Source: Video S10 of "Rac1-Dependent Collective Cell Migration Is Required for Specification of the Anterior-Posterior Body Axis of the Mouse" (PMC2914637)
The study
The authors image intact early mouse embryos, wild-type and lacking the small GTPase Rac1, to examine how cells of the anterior visceral endoderm (AVE) behave. The AVE is a group of cells in the visceral endoderm, the single-layered epithelium covering the embryo; it is first found at the distal tip, around embryonic day 5.5.

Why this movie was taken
It is a close-up of one cell from a longer film (Video S9) of a cultured Rac1 null embryo, from a litter dissected at e5.5. Green is Hex-GFP, a transgene marking AVE cells. Frames are individual confocal sections, aligned on the centre of the cell body, so movement of the whole cell across the field is removed. The two halves appear to show the same view: GFP alone on the left, and on the right with the tracked cell's contour painted blue by the authors. The printed clock (h:min) runs from 0:00 to 2:30. The source film had 10 min between frames and 2 µm between slices; this file has only 12 frames, so the spacing may be uneven. No scale bar; orientation is not stated.

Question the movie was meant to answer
What happens to the shape of a single AVE cell without Rac1, and to its contact with its surroundings, over this time?

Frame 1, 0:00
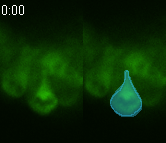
The cell outlined here belongs to the anterior visceral endoderm (AVE), a small group within the single-layered epithelium that wraps the epiblast. In that layer, cells normally keep their apical face to the outside, hold their neighbours through lateral junctions and rest basally on the matrix over the epiblast. In wild-type embryos, AVE cells leave the distal tip around e5.5 and move proximally, still within the epithelium, to mark the future anterior; their signals restrain posterior fates in the epiblast beneath. Rac1 typically drives branched actin assembly through WAVE and Arp2/3, which powers protrusions, and it also supports adhesion. This film asks how one AVE cell's shape and contacts fare without it.

At the start, the Rac1 null cell is polarised in shape but shows no broad leading protrusion. Its rounded body bulges into unlabelled space, probably outside the embryo, while a tapering neck reaches back among other Hex-GFP cells, presumably toward its basal side. Hex-GFP is strongest at the base of the neck, so cytoplasm is concentrated there; the dimmer zone in the body could be the nucleus or one of the large apical vacuoles typical of this tissue. The cell still appears connected, although one section cannot show where the neck ends.

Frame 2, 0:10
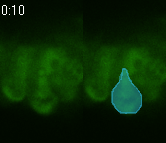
Over these ten minutes the Rac1 null cell holds its teardrop shape and still appears attached: its rounded body bulges outward about as far as before, and it extends no new protrusion. The neck looks somewhat thicker, and its Hex-GFP now runs almost without a break into the signal of the cell above, so the cell may reach deeper into the layer than the painted outline suggests.

Inside the cell, the bright patch at the base of the neck has given way to a strand along the neck and a crescent at the outer pole, with a dim zone between them. Cytoplasm may have flowed around a nucleus or vacuole, but a slightly different optical section could produce the same change, as the neighbours' signal patterns also differ. The neighbour on one side is likewise elongated with a domed outer end, so bulging alone does not show that this cell is losing contact.

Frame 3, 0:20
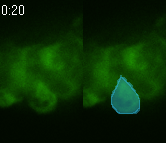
The Rac1 null cell appears to be drawing in its neck: the narrow stalk has shortened into a broad cone, while the rounded body bulges outward about as far as before. If so, the cell is gathering its cytoplasm into the body, consistent with Hex-GFP now filling the cone. Cortical actomyosin tension could do this if the inner end is weakly anchored, perhaps because Rac1 no longer supports adhesion and spreading there, but the movie shows neither.

A dim gap now separates the tip from the bright cell deeper in the layer, which weakens my earlier suggestion that this cell reached into that signal. Contact is not necessarily lost, because the cone's side still meets dimmer Hex-GFP tissue. The neighbours' profiles have also changed greatly, so a different section, missing a thin neck, remains possible.

Near the outer pole, a thin rim of cytoplasm surrounds the dim zone, whose darker spots slightly favour vacuoles over a nucleus.

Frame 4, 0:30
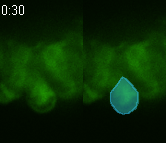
The Rac1 null cell stays rounded up rather than re-extending its neck: its inner end is still a short, blunt cone, and its length has barely changed. The shortening seen earlier has therefore slowed or paused, but its persistence into a second time point makes a missed thin neck somewhat less likely. The cell still puts out no protrusion toward its neighbours.

Inside, the brightest Hex-GFP now sits in the middle of the body, with a dim crescent beneath a thin, smooth rim at the outer pole. That layout suits vacuoles packed under the apical membrane. Because untagged GFP normally enters nuclei, the bright mass could include the nucleus, making my earlier nuclear reading of the dim zone less likely.

A dim strip now runs along one flank, between this cell and the elongated neighbour. It could be lost lateral contact or simply unlabelled or vacuolated cytoplasm. The cone's other side still merges with dimmer Hex-GFP tissue, so the cell is not visibly detached.

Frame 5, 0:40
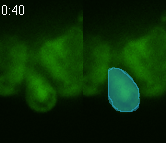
The Rac1 null cell has not visibly kept shortening: its inner end now reaches farther into the layer as a broad, blunt wedge leaning against one neighbour, and its outline is over a quarter longer. The outlined area is also about 40% larger, which a cell is unlikely to gain in ten minutes. This section probably cuts the cell more fully, or the contour takes in some of the neighbour, and re-extension is only one possibility. The shortening I described at 0:20 and 0:30 therefore looks less secure. The wedge is smooth and shows no obvious protrusion.

Contact looks uneven. The wedge's Hex-GFP still merges with the neighbour it leans on, so the cell's edge there is hard to place, but the dim strip on the opposite flank is now sharper and runs past the inner end. Nearer the outside, clefts separate the body from both neighbours, and its dome stands slightly farther beyond theirs. Close contact is visible only at the inner end in this section, though unlabelled material could fill the strip.

The dim zone now wraps around a compact bright core beneath a thin rim, which fits peripheral vacuoles around a central mass, perhaps including the nucleus.

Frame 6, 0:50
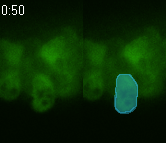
The Rac1 null cell now appears as a blunt column, without the wedge that leaned on its neighbour. Its outline is about a quarter narrower and a sixth shorter, and its area is back to that of 0:20 and 0:30. The large outline at 0:40 is thus the exception, probably a fuller section or a contour that took in some of the neighbour, so the wedge need not have been an extension that has now been withdrawn. Again no protrusion appears.

Contact now looks different: a hazy gap parts the inner end from the neighbour it had leaned on, while the strip on the opposite flank is less distinct. Contact therefore seems to vary with the section rather than being held at one site. Dim Hex-GFP still surrounds the inner half, so detachment is not shown.

Hex-GFP fills the inner end, while the outer half holds separate dark holes, one ringed by cytoplasm near the pole. These strengthen the vacuole reading. The neighbour has similar holes beneath its dome, so vacuolation is not peculiar to this bulging cell.

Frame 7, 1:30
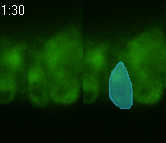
Over this 40-minute step, the Rac1 null cell has regained a tapered inner end and sits more nearly level with its neighbours. Its outline is about a fifth longer at similar width, and its dome, which stood well beyond theirs at 0:50, now only slightly exceeds them. It may have re-extended inward while the neighbours bulged outward, or this section may pass nearer its long axis. Either way, the neck withdrawal I suggested at 0:20 was not a lasting retraction, and the cell is not being steadily extruded.

Contact also looks closer on one side: the outer flank now lies against a neighbour's rounded dome, while a dim cleft remains on the other. The tip is smooth, with no evident protrusion, and fades into weak Hex-GFP, so its anchorage is unresolved.

Hex-GFP is concentrated toward the inner end, above a large dim zone with a thin rim. The separate holes may be fused vacuoles or simply cut differently. Neighbours share this layout, and a wild-type AVE cell filmed by the same authors also has bright cytoplasm inwardly and vacuole-like holes near its outer pole. Loss of Rac1 has therefore not visibly upset this arrangement, although Hex-GFP does not directly report polarity.

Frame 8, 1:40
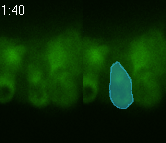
The Rac1 null cell largely holds its shape, with the same length and width as ten minutes ago, so the longer, tapered form seen at 1:30 is not a one-frame appearance. Its inner end has only shifted toward one flank and become more square-shouldered. That could be slight cortical remodelling or a different cut, but it is not an obvious protrusion, and the cell makes no net inward or outward progress.

Contacts also look much the same: the outer flank still lies against the neighbour's dome, now nearly level with its own, and the dim cleft persists on the other side. The inner tip still fades into weak Hex-GFP.

The inner Hex-GFP patch is smaller and dimmer, while cytoplasm forms a more even rim around the outer dim zone. One neighbour now shows a sharply ringed dark hole, probably a vacuole, while the other has lost its own, so a change of section is likely.

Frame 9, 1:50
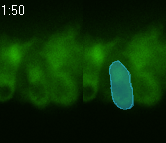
The Rac1 null cell keeps its length and its place in the layer, so there is no sign of extrusion over this interval; alignment on the cell hides any travel along the layer. Its inner end has filled out from a shouldered cone into a blunt, rounded tip, making the cell a slightly tilted capsule. Its Hex-GFP patch there is broader and brighter, so cytoplasm may have collected inward, though a more central section would look similar. The tip remains smooth, with no evident protrusion.

Contacts persist unevenly: one flank still abuts the neighbour's dome, while the cleft on the other side and a dim gap beyond the inner tip remain.

The outer half now shows a dark hole ringed by cytoplasm, and the adjoining neighbour has regained a rimmed dim zone, suggesting that its vacuole had merely left the previous section.

Across the cleft, a column of Hex-GFP joins a bright inner patch to the ringed hole near the outside, so both probably belong to one tall neighbour. From its inner end a thin, oblique extension now runs over the space beyond the tracked cell's tip. This is where wild-type AVE cells send out basal projections (PMC4216468). It may be a slender protrusion made without Rac1, perhaps driven by another GTPase such as Cdc42, or a stretched contact; one frame cannot distinguish them.

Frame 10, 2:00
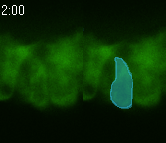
The Rac1 null cell has reshaped its inner half from a blunt capsule back into a tapered neck, hollowed on one flank, while the rounded outer body keeps its place. Its length is almost unchanged, so the cell has mainly narrowed inwardly rather than advanced. Local cortical contraction could do this, though a different section could too. The neck is smooth, with no obvious protrusion.

The inner tip now appears to reach the bright inner end of the neighbour across the cleft: weak Hex-GFP bridges them, closing the inner end of the cleft into a dark pocket. This favours contact near the basal side over progressive detachment, although blur could mimic a bridge. The other flank still adjoins the neighbour's dome.

Most of this approach comes from the neighbour, whose brightest cytoplasm has shifted toward the tip by about a third of the tracked cell's width, while the tip itself has hardly moved sideways. The neighbour's thin extension is now a short, broad point. Its inner end may be spreading beneath the tracked cell, or the thin part may have shortened or left the section, so a protrusion remains unproven.

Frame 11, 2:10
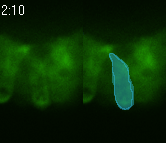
The Rac1 null cell has lengthened and evened out: its rounded outer body is some 10 to 20% narrower, its inner half keeps about the same width, and its tip reaches farther inward, making the outline roughly a tenth longer. The outlined area changes little, so cytoplasm moving from body to neck is plausible, although the neighbours' altered profiles mean a different section could contribute.

The tip now tilts to the edge of the bright inner end of the neighbour across the cleft, supporting the contact suggested at 2:00 and arguing against progressive detachment. The two signals are continuous there, so the exact end of the tracked cell cannot be placed. Tension through a remaining adhesion could draw the cell out, or the cell could be extending itself; the smooth, narrow tip does not distinguish these.

Lateral contact remains uneven, with the dim cleft running along one flank. On the other, the neighbour's dome has faded, so the tracked cell's pole stands out more without having clearly moved outward. Hex-GFP forms a bright cap there, beneath a dim zone consistent with vacuoles.

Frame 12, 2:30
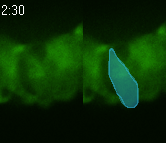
The Rac1 null cell ends the film as a tilted spindle, still held in the layer rather than extruded. Its inner tip reaches slightly deeper while its outer pole shifts sideways without bulging farther, so the outline lengthens by under a tenth. The outline does not get thinner, and its area rises by about 15%, so contraction alone would not explain the change; a fuller section probably contributes, along with possible pulling or pushing by neighbours. The smooth, tapered tip shows no obvious protrusion.

The tip still lies against the inner end of the neighbour across the cleft. Hex-GFP falls off smoothly from the neighbour across the tip, and a dim gap opens only farther out along the flank, so contact remains probable although no boundary between the cells is resolved. The cleft along that flank is sharper, yet dim Hex-GFP now closes its outer end against the cell body, suggesting a pocket between cells still joined at their outer ends.

Hex-GFP again concentrates inwardly and the outer cap is gone, so that cap was not a lasting polarity. Over 2.5 hours, this cell's outline changes repeatedly without evident protrusions, unlike wild-type AVE cells, which send long basal projections in the direction of migration (PMC4216468).

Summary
AVE cells belong to a single-layered epithelium, in which migration depends on remodelling shape and contacts without leaving the layer. Rac1 normally supports protrusion through WAVE and Arp2/3. Here a Rac1 null cell begins as a teardrop, its rounded body bulging beyond its neighbours (0:00–0:10). Its narrow neck shortens to a cone (0:20–0:30), then its inner end appears as a wedge and a blunt end (0:40–0:50). By 1:30 it is about as long as at the start but a fifth to a quarter narrower, tapered inwardly and nearly level with its neighbours. It changes little through 1:50, tapers again at 2:00 and ends as a tilted spindle (2:30), with an outline roughly a third longer than at the start. The net change is therefore from bulging to slender, not extrusion. Actomyosin contraction, pulling through remaining adhesions or squeezing by neighbours could drive it, but none is visualised. Changing optical sections probably account for some of the frame-to-frame variation: the outlined area jumps by about 40% at 0:40 and is back to its earlier value at 0:50.

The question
Partly answered. Without Rac1, this AVE cell's outline keeps changing, from teardrop (0:00) through blunt cone (0:30) and capsule (1:50) to spindle (2:30), and shows no evident protrusion. Wild-type AVE cells tracked by the same authors in single sections, ten or more minutes apart, show plain, often forked projections from their inner ends, so large ones should have been visible here. The cell stays within the layer among Hex-GFP neighbours, with one flank against a neighbour's dome at 1:30–1:50 and a cleft along the other. From 2:00 to 2:30 its tip meets the signal of the inner end of the neighbour across that cleft, though no boundary is resolved. Single sections without membrane or matrix labels cannot prove continuous contact or exclude fine protrusions. Alignment on the cell removes its displacement, so migration failure cannot be judged here. One mutant cell fits the published finding that Rac1 mutants lack AVE protrusions and migration and show little cell shape change (PMC4216468) as regards protrusions, but its outline is not static.

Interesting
1. The initial bulging cell becomes slender and level with its neighbours (0:00, 1:30, 2:30). Other Hex-GFP cells bulge too in the film of the whole embryo. It might be reintegrating after mitotic rounding, or lengthening through Rho/ROCK-driven contractility. I am moderately sure of the shape change, but no division is seen and the causes are guesses. Test with H2B and membrane reporters, then ROCK inhibition.

2. Dark holes ringed by cytoplasm lie near the outer pole of this cell and its neighbours (0:50, 1:30, 1:50), as they do in the authors' wild-type AVE cells. They are probably apical vacuoles, suggesting that this layout survives without Rac1. I am fairly sure they exclude GFP, less so of their identity. Test with dextran uptake and LAMP1 staining, against wild-type littermates.

3. The neighbour across the cleft shows a thin oblique extension from its inner end at 1:50, shorter and broader by 2:00, as its bright cytoplasm shifts toward the tracked cell. It could be a Rac1-independent protrusion, perhaps Cdc42-driven, or a stretched contact. A cell in the authors' embryo lacking Rac1 in the visceral endoderm also puts out short, brief spikes, so small protrusions without Rac1 are plausible. Confidence is low. Test with faster volumetric imaging of mosaic membrane and F-actin labels, plus Cdc42 inhibition.

